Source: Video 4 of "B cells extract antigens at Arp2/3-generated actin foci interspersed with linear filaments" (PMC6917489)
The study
The authors place B cells on plasma membrane sheets (PMSs) carrying a surrogate antigen, image F-actin where the cell contacts the sheet (the immune synapse), and test how different actin polymerization pathways contribute to its organization and to antigen uptake.

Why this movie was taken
It is part of the inhibitor tests. Primary mouse B cells expressing Lifeact-GFP (labels F-actin; shown in greyscale) have spread on PMSs loaded with anti-Igκ F(ab')2. Three labelled panels, left to right: DMSO (solvent control), CK666 (inhibits the Arp2/3 complex, which nucleates branched actin) and SMIFH2 (inhibits formins, which produce linear actin filaments). In the matching experiments inhibitors were added about 5 min after initial spreading. Imaging is by TIRF, so only actin close to the contact surface is seen. Stated time resolution 100 ms; the printed clock runs from 0.0 to 119.9 s, and the file may not hold every acquired frame. No scale bar is visible.

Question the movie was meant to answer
How do the shape, abundance and movement of F-actin structures at the synapse compare between control cells and cells treated with each inhibitor?

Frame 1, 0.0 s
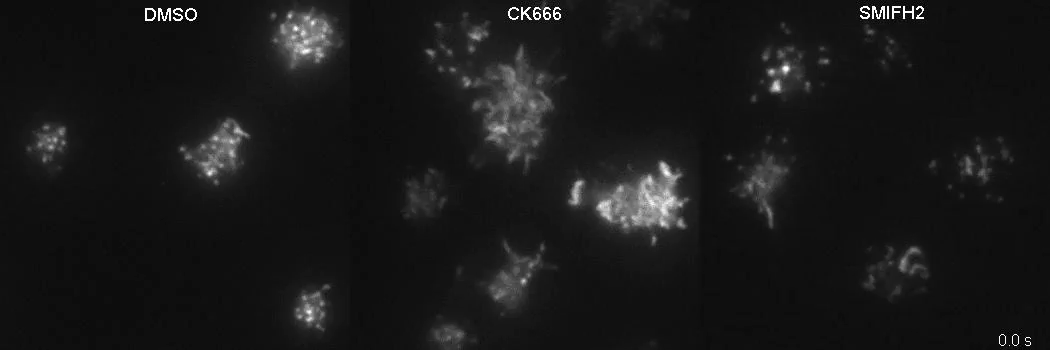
These primary B cells have already spread on the membrane sheets and are holding an immune synapse, where B cell receptors bound by anti-Igκ signal to the actin machinery. Receptor signalling in B cells is known to activate Arp2/3, which branches new filaments off existing ones into dense, pushing networks, and formins, which elongate unbranched filaments. Together with myosin, actin helps the cell pull antigen off the sheet and internalize it. Blocking each nucleator tests which structures it maintains, and because filaments turn over within seconds to minutes, what remains should reflect ongoing assembly.

The control cells concentrate F-actin in many compact puncta over a fainter meshwork, with a few short spikes at the edge; the puncta are probably small branched patches. With Arp2/3 inhibited, the larger contacts instead contain elongated, interwoven bundles and spiky margins, as in the enlarged cell, consistent with formin-built actin dominating. With formins inhibited, most cells keep separate puncta with little fibrous actin between them, although one retains a long process and another a curved ribbon, so the effect varies between cells. Brightness also differs among neighbours, partly through Lifeact expression, so shape is safer evidence than intensity. One frame cannot show turnover or movement.

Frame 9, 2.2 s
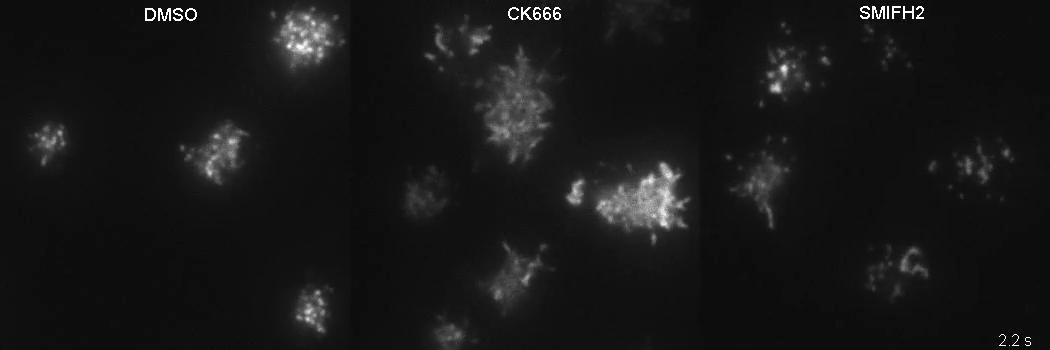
In all three conditions the B cells keep their contacts roughly in place while remodelling the actin inside them within about two seconds, so the synapse is a stable footprint over a restless cytoskeleton. Control cells keep their punctate pattern, but individual puncta shift or change brightness, and the central cell's edge spike shortens.

The Arp2/3-inhibited cells rearrange elongated actin instead. The large spiky cell progressively loses peripheral actin beside its body, and its coarse interior bundles give way to a finer texture. Its upper neighbour's fragments become longer, curved streaks, and the isolated ribbon near the brightest cell kinks and compacts. Filament turnover, bending and myosin pulling could each contribute, but in TIRF a fading bundle may also have lifted off the sheet.

With formins inhibited, scattered puncta persist, and so do the long process and the curved ribbon, which keeps its arch and short arm while the faint link between them dims. Those structures may predate the drug or reflect incomplete inhibition. This interval is too short to rank turnover rates between treatments.

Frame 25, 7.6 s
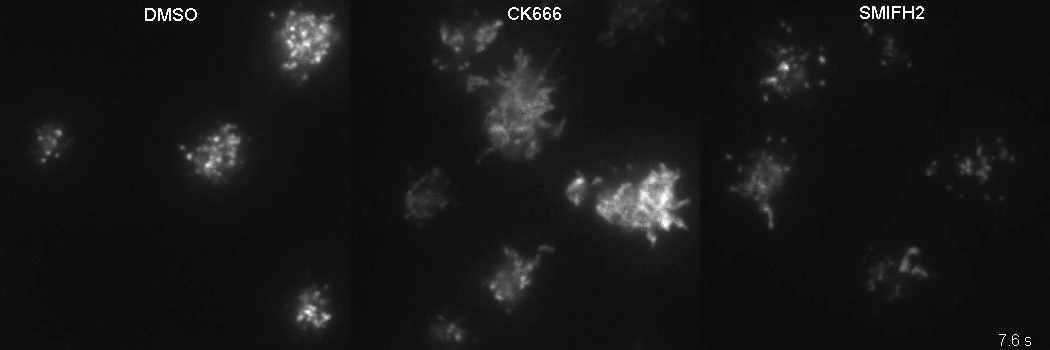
Over these five seconds the B cells keep their footprints and rebuild actin locally, and the Arp2/3-inhibited cells show the clearest gains. The large spiky cell, which was losing edge actin earlier, now puts out a forked projection within about a second at the end of the interval, so that loss was not a steady retreat. Formin-driven elongation would suit this growth, although a preformed bundle settling onto the sheet would look the same in TIRF. Between this cell and its upper neighbour, a patch that had faded brightens again. The brightest cell gathers actin into thicker bands on one side, and its isolated ribbon rounds into a compact body, perhaps through myosin contraction.

Control cells keep discrete puncta that rearrange; the smallest cell loses several, by disassembly or lifting from the sheet. With formins inhibited, the curved hook opens into an angular, dimmer fragment, and the long process persists while its base starts to bend. Residual fibrous actin there is therefore still remodelled, not simply frozen.

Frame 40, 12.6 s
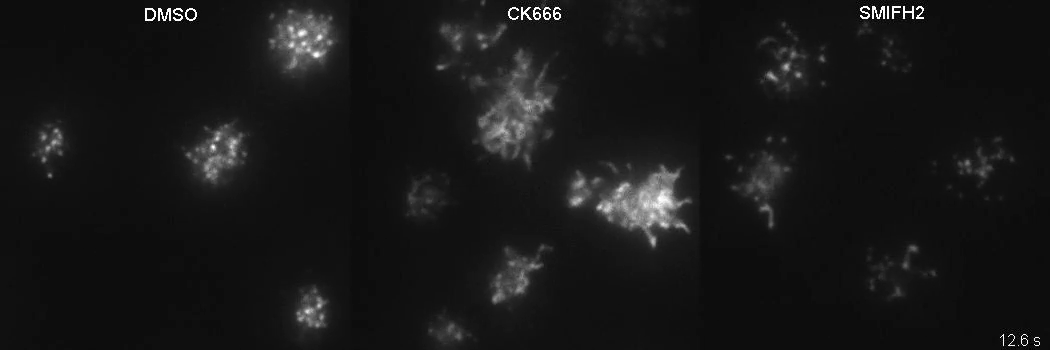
The Arp2/3-inhibited B cells keep assembling and dismantling elongated actin, and individual protrusions last only seconds. The large spiky cell loses most of its forked projection within about two seconds, leaving a detached, fading remnant, so that gain was transient. Meanwhile it shows a new spike at its lower edge, and a straight one lengthens progressively at its upper side, consistent with formin-driven elongation. Its fine interior texture coarsens again into curved, interlaced bundles, perhaps through crosslinking or myosin pulling. The compact body beside the brightest cell separates into two lobes, so its rounding was not lasting contraction, and small streaks strengthen nearby.

The central control cell also raises a spike, which peaks at about 10.6 s and has nearly faded by the end, so linear protrusions do form with Arp2/3 active, but here they are sparse among puncta. With formins inhibited, the angular fragment breaks into smaller pieces, yet the uppermost contact builds a thin arched ribbon at its edge from about 9 s. Fibrous actin can therefore newly appear under this drug, through residual formin activity, another pathway or movement into the TIRF field. The long process persists but bends sharply at its base. Retraction and lifting from the sheet remain indistinguishable in TIRF.

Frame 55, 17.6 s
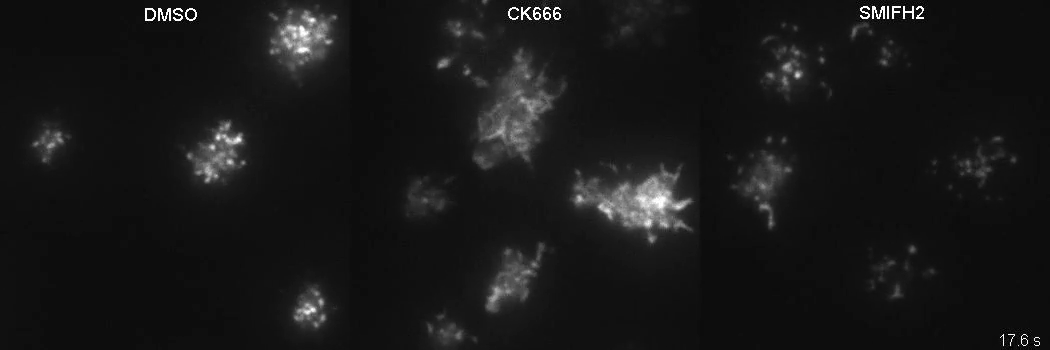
The Arp2/3-inhibited B cells can still extend broad edges as well as spikes. Over about three seconds, the large spiky cell pushes out a rounded lobe at its lower margin, with a faint interior and a brighter rim. Formin-built filaments could support it, but a pressure-driven bleb gaining an actin cortex, residual Arp2/3 activity or membrane settling onto the sheet could look similar. The forked projection's remnant disappears. The brightest cell gradually loses most of its lower spike while fibrous actin fills the gap to its two-lobed companion, so that body was probably part of the same contact. The upper neighbour loses streaks, leaving sparser fragments.

Control cells remain punctate: the central cell's puncta gather into coarser clusters, and the smallest cell's contact compacts as its lower puncta disappear. With formins inhibited, the long process persists and a curved ribbon appears beside the small upper cell within the last two seconds. Elongated actin can therefore still become visible there, through residual formin activity, another assembly pathway or movement into the TIRF field.

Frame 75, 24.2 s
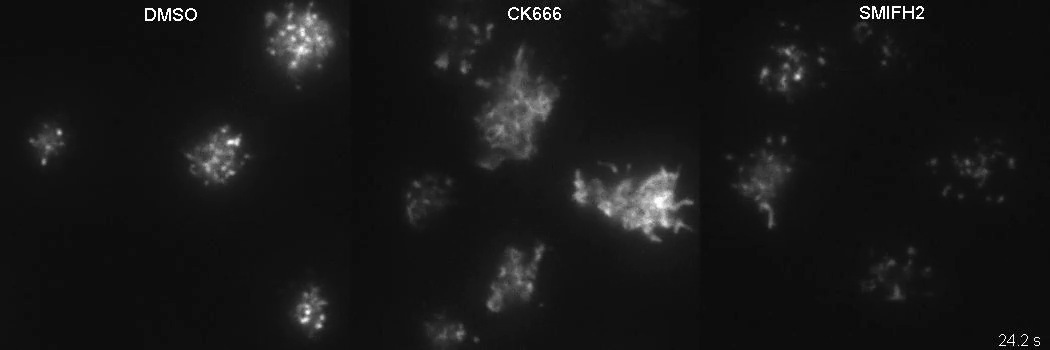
The Arp2/3-inhibited B cells keep renewing their fibrous actin without changing footprint much. The large spiky cell's rounded lobe thins over several seconds to a faint lower edge and its side spikes shorten, while beside it another part of the margin rounds into a loop and then blends into the interior meshwork. In other cells, blebs grow over 10–30 s and retract over 1–2 min once a cortex re-forms inside (PMC4632591); this lobe rose and thinned within about ten seconds, so it looks more like a brief protrusion, though lifting from the sheet remains possible. The brightest cell regrows its lower spike as a bent process, so the earlier loss there was reversible. The cell below it raises a rounded, rimmed lobe that narrows by the end, and gains bright puncta in the last second or two. Puncta are therefore not exclusive to active Arp2/3; these could be actin clumped by myosin, or residual branching.

The central control cell's coarse clusters disperse into finer puncta, leaving one short bright bar at the edge. With formins inhibited, the new curved ribbon fades within a few seconds while the long process persists, again showing that residual fibres differ in stability.

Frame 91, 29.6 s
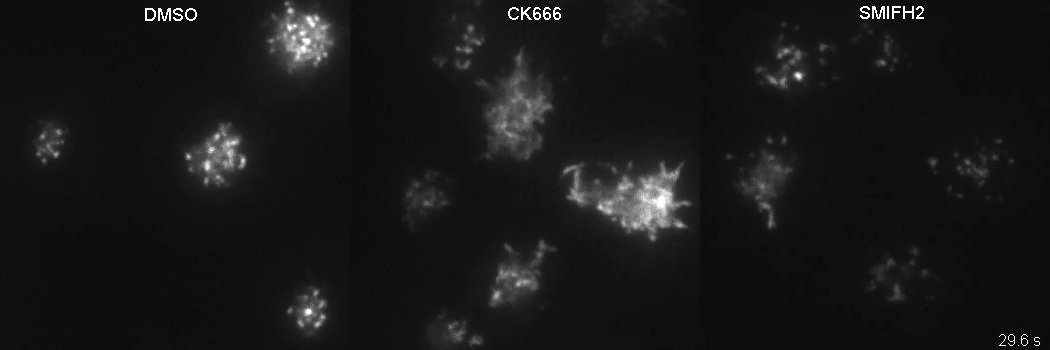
The Arp2/3-inhibited B cells now turn compact actin back into linear structures. The brightest cell's two-lobed companion straightens into a bar, and from about 27 s a side arm grows from its tip, lengthening steadily to the end. Actin thins between the bar and the cell body but still links them near the base, supporting one shared contact. Formin-driven elongation and bundling probably build this hook. Its fork need not mean residual Arp2/3 activity, because TIRF shows whole bundles, not individual filament branches. The same cell lengthens upper edge spikes while its bent lower process shortens, and the cell below it raises a second spike. The large spiky cell loses its faint lower edge, and a straight interior bundle forms at about 27 s and is still present, though shorter, at the end.

Control cells still make puncta: the central cell's bright bar gives way to clusters, and the lowest cell strengthens one central punctum. With formins inhibited, the uppermost large contact also brightens one punctum, so puncta can still gain F-actin, probably through Arp2/3, while the long process persists.

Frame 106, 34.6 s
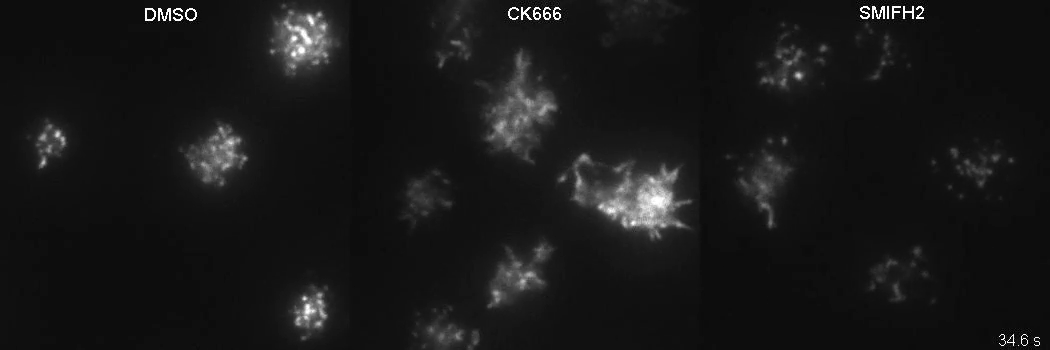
The Arp2/3-inhibited B cells keep remodelling bundled actin, and the brightest cell now links its hook back to its main contact. The side arm first extends past the bar's tip into a straight diagonal rod. From about 33 s the rod and bar meet at a bright apex while the outer arm thins. A faint strand then joins this apex to a curved spike on the body, outlining an actin-poor area. This could be formin-built bundles bracing the rim of a thin membrane fold, or separate bundles meeting and crosslinking. The large spiky cell loses part of its looped lower margin, coarsens its interior and grows a pointed lower spike. Below the brightest cell, a neighbour's spike condenses into a clump at its end.

Control puncta reorganize within seconds: the central cell's become finer, the lowest cell's dominant punctum gives way to several clusters, and the smallest cell brightens lower puncta. With formins inhibited, the small upper cell keeps its column of puncta, and from about 32 s a tapering streak extends outward from the lowest one, so fibrous actin can recur there beside puncta; the long process persists.

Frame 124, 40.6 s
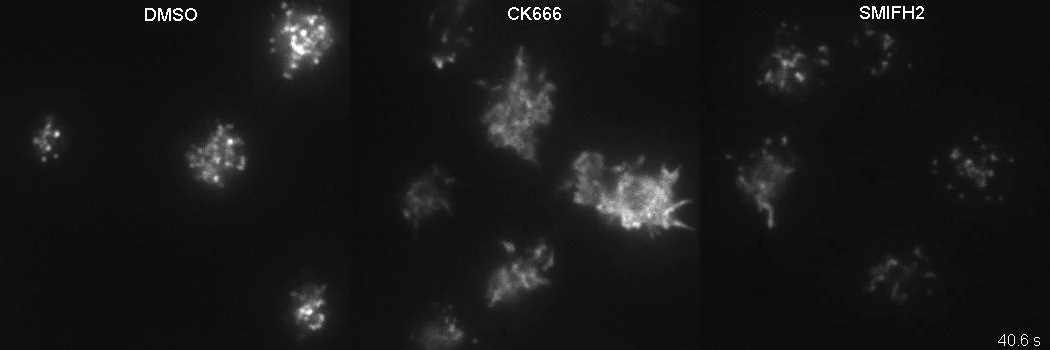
The brightest Arp2/3-inhibited B cell now converts its bundle-framed extension into a rounded, actin-filled lobe. By about 37 s the strand linking apex and body spike is gone, so that frame was short-lived. The apex bundle curves into an arch, then a loop with a dim centre that fills with fine meshwork by the end. This favours a membrane lobe rimmed by actin over separate bundles; a bleb acquiring cortex, probably with formin help, or a fold settling onto the sheet could explain it. In the body, the bright central focus spreads into a more even network, through disassembly, redistribution or lifting. The neighbour below also shows a faint, rimmed lobe, while the large spiky cell's bundles give way to finer texture. Its upper neighbour keeps only a small patch of bright actin, under a third of its area at the start, so that cell has retracted from or lifted off much of the visible sheet.

Control cells keep regrouping puncta: the central cell's coarsen again and the smallest cell loses several. With formins inhibited, the small upper cell's streak detaches as a short bar and fades by about 38 s, leaving puncta, and the lowest cell's fibrous actin dims, but the long process persists.

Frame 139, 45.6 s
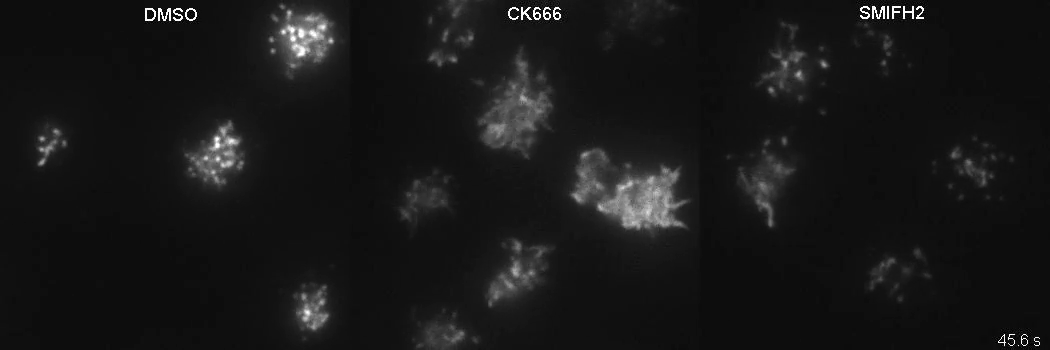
The brightest Arp2/3-inhibited B cell keeps its new lobe for the whole interval but changes the actin inside it. By about 43 s the lobe's upper interior is dimmer than its rim, and actin thins where its base joined the body while a bright point sharpens at its outer lower corner. The lasting rim suggests actin supporting a membrane edge, built from formin-derived filaments or residual branching; thinning could reflect disassembly, contraction or lifting from the sheet. The body's actin-poor centre fills within about two seconds. The large spiky cell strengthens a patch at its lower side that rounds into a small, rimmed lobe by the end, while its pointed lower spike shortens. In the neighbour below, the faint rimmed lobe fades after about 43 s, so lobe lifetimes vary.

Control cells still regroup puncta: the central cell's become brighter and more distinct, and the smallest cell forms a short row after losing several. With formins inhibited, the long process persists, and the uppermost large contact gains short, roughly radial streaks, again showing residual elongated actin.

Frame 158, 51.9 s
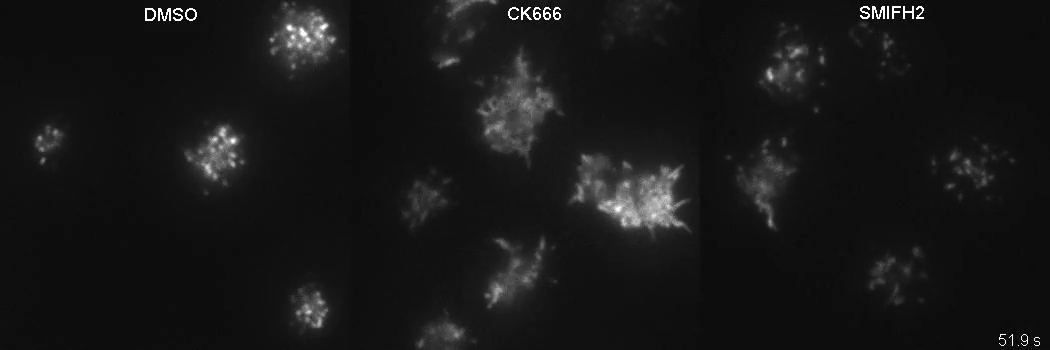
The brightest Arp2/3-inhibited B cell now shifts from a rounded, rimmed lobe toward spikes. It keeps the lobe, but the smooth actin rim loses continuity from about 49 s, and the outer lower corner draws out into a short spike by about 51 s. The rim was therefore not a stable cortex; its actin may have disassembled or been rebundled, perhaps with formin elongation at the corner. A dimmer cleft also divides the cell's body network late on, through local disassembly, contraction or lifting from the sheet.

The large spiky cell's small lobe broadens into a rounded lower margin, and the bright bar at its inner side dims toward the end, while the lower spike regrows and a side spike lengthens and bends. The lobe was thus absorbed into a wider edge, so rounded and spiky margins can coexist in one contact. In the neighbour below, clumped actin resolves into two slender arms, further evidence that compact and linear forms interconvert.

Control cells remain punctate, the smallest loses its short row, and the central one raises an edge spike for about three seconds. With formins inhibited, the uppermost contact's radial streaks give way to coarser clumps, while the long process persists.

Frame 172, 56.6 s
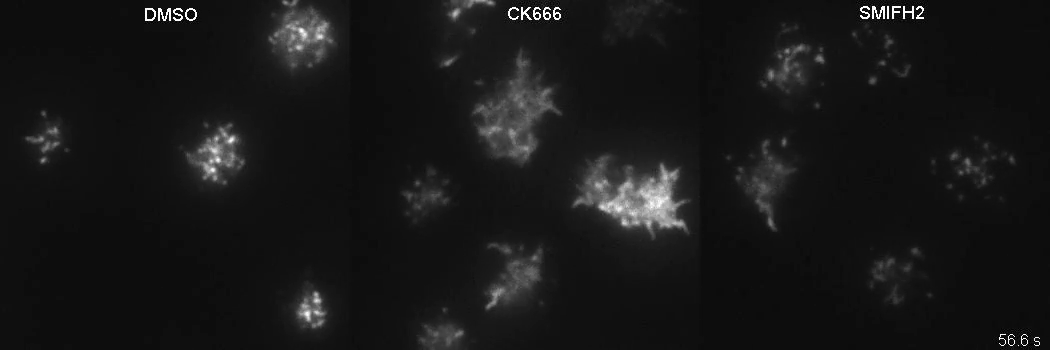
The Arp2/3-inhibited B cells rebuild bundles at their margins and inside their contacts at once. The large spiky cell gradually loses its lower spike while bundles outline dim pockets in the lower part of its contact, leaving a rounded margin by the end. Its spike actin may have been disassembled or folded into this coarse mesh, where crosslinking and myosin tension could gather formin-built filaments into cables. The brightest cell's lobe becomes ragged, its corner spike bends outward and then thins, while the main body lengthens upper and lower spikes and closes the cleft seen earlier; that division was therefore transient. The neighbour below shortens one slender arm, lengthens and then dims the other, and strengthens a rod-like process at its opposite end.

Among controls, the smallest cell's puncta give way to short, radiating streaks, and the lowest cell condenses into fewer, brighter puncta, so punctate and linear actin also interconvert with both nucleators available. With formins inhibited, the small upper cell again shows a curved ribbon, and the long process persists. Such recurring fibres make simple leftover actin less likely, though movement into the TIRF field remains possible.

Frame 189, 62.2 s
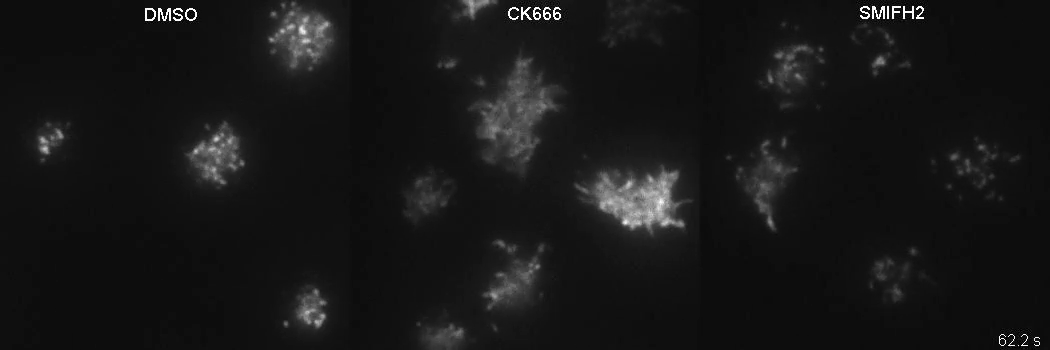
The brightest Arp2/3-inhibited B cell now reabsorbs its ragged lobe into one continuous actin network, and its contact area falls by about a sixth. The lobe's upper part recedes and the gap to the body fills, while the outer margin sends out two roughly parallel spikes that are clear by about 61 s. A spike in the gap becomes a bright bar by about 60 s, then fades into the surrounding mesh. Formin-driven elongation probably builds the spikes, while retraction and crosslinking could fold the lobe back in.

The large spiky cell loses the cables around its dim pockets between about 58 and 61 s, leaving finer texture, so those cables were not a lasting scaffold. As they fade, faint lobes spread beyond its lower margin, perhaps as membrane advances ahead of dense actin. Its side spike bends into a hook, then blurs into a faint, broader edge, perhaps as membrane spreads around it. The neighbour below breaks one arm into puncta.

Among controls, the smallest cell's streaks return to compact puncta and the lowest cell's dominant puncta disperse into finer ones. With formins inhibited, the small upper cell's ribbon condenses into clumps, while the long process persists.

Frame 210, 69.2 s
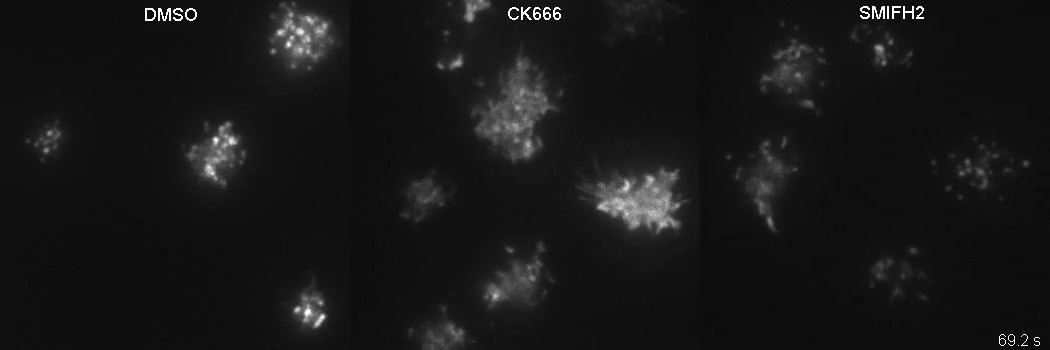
The brightest Arp2/3-inhibited B cell now gathers actin inside its reabsorbed lobe into a dense arc while its margin fans into finer spikes. Surrounding mesh thins, a bright bar is clear by about 67 s, and it bends into a crescent that lasts to the end. Formin-built filaments may be bundled and bent by myosin tension, although a membrane fold pressed against the sheet could look similar. The paired spikes give way to several thinner ones, so the network's continuity was brief. The large spiky cell pulls in its lower edge and builds a bright patch there from about 67 s, while its blurred side edge resolves into short spikes, then recedes. The neighbour below keeps its beaded arm but loses most of the other, and gathers a bright clump at its lower end.

Among controls, the central cell's puncta coarsen toward its lower edge, and the lowest cell raises a thin spike, then forms a bright bar; the smallest cell dims. With formins inhibited, the long process persists, while the small upper cell's dominant clump narrows from a wedge into an elongated column without breaking up.

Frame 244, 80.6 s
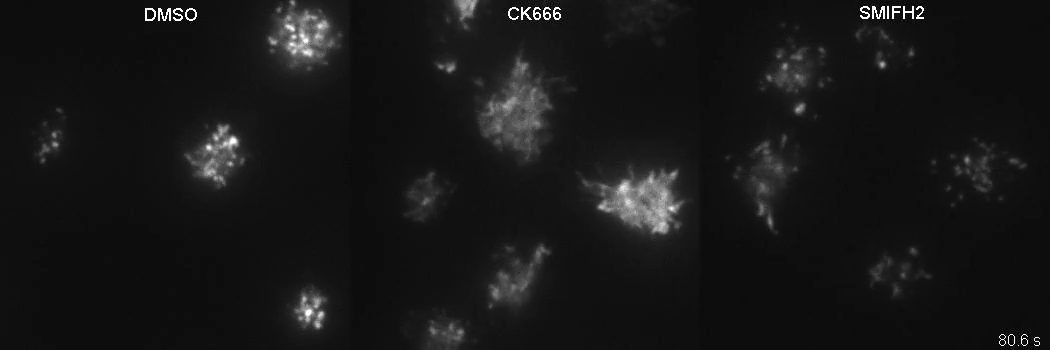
The brightest Arp2/3-inhibited B cell now condenses its actin arc and then redraws it as a linear structure. The crescent tightens into a compact focus by about 75 s, elongates into an oblique bar over the next few seconds, and dims by the end. Myosin contraction followed by formin elongation or bundling could explain this, but a tilting membrane fold could too. The cell's fine fan of spikes meanwhile gives way to fewer, thicker, bent processes, perhaps by lateral bundling. The neighbour below enlarges a marginal patch until about 75 s, then loses it, while fragments on its other side join into a continuous arm. The large spiky cell loses its bright lower patch within about four seconds and later shows a straight interior bundle that fades again.

Among controls, the central cell disperses its lower clusters, the smallest thins to a sparse row, and the lowest cell's bar returns to puncta. With formins inhibited, the uppermost large contact brightens a punctum beyond its edge. The long process still persists, but its base loses continuity, so even this structure is slowly rebuilt or partly lifted.

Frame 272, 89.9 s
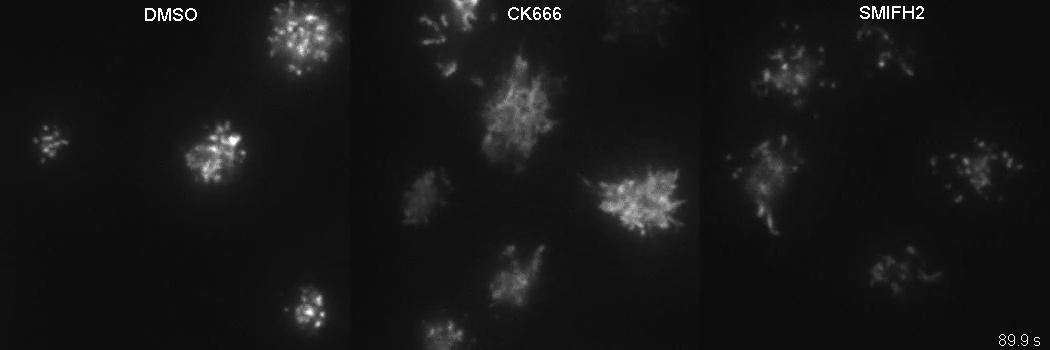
The Arp2/3-inhibited B cells launch a burst of linear actin. The large spiky cell's upper neighbour, which had kept little actin on its near side, shows a spot at about 83 s that lengthens over roughly four seconds into a rod, and a second rod follows from about 87 s; more streaks strengthen beside them. Its bright contact area doubles, so this cell is probably spreading again. Progressive lengthening fits formin-driven elongation, but a finger settling onto the sheet from one end would look similar. The large spiky cell rounds its lower margin by about 85 s, then leaves a faint lobe there while straight bundles sharpen in its upper interior. The brightest cell closes a small, short-lived loop at one corner, and its long bent process fades while stubby spikes remain beside it. The neighbour below thins its arm and regains a second.

Among controls, the smallest cell compacts its row into a cluster, and the central cell briefly shows short spikes before one edge focus dominates. With formins inhibited, the lowest cell gains a curved marginal ribbon by about 87 s that lasts to the end, and the uppermost large contact's outlying punctum fades; the long process persists.

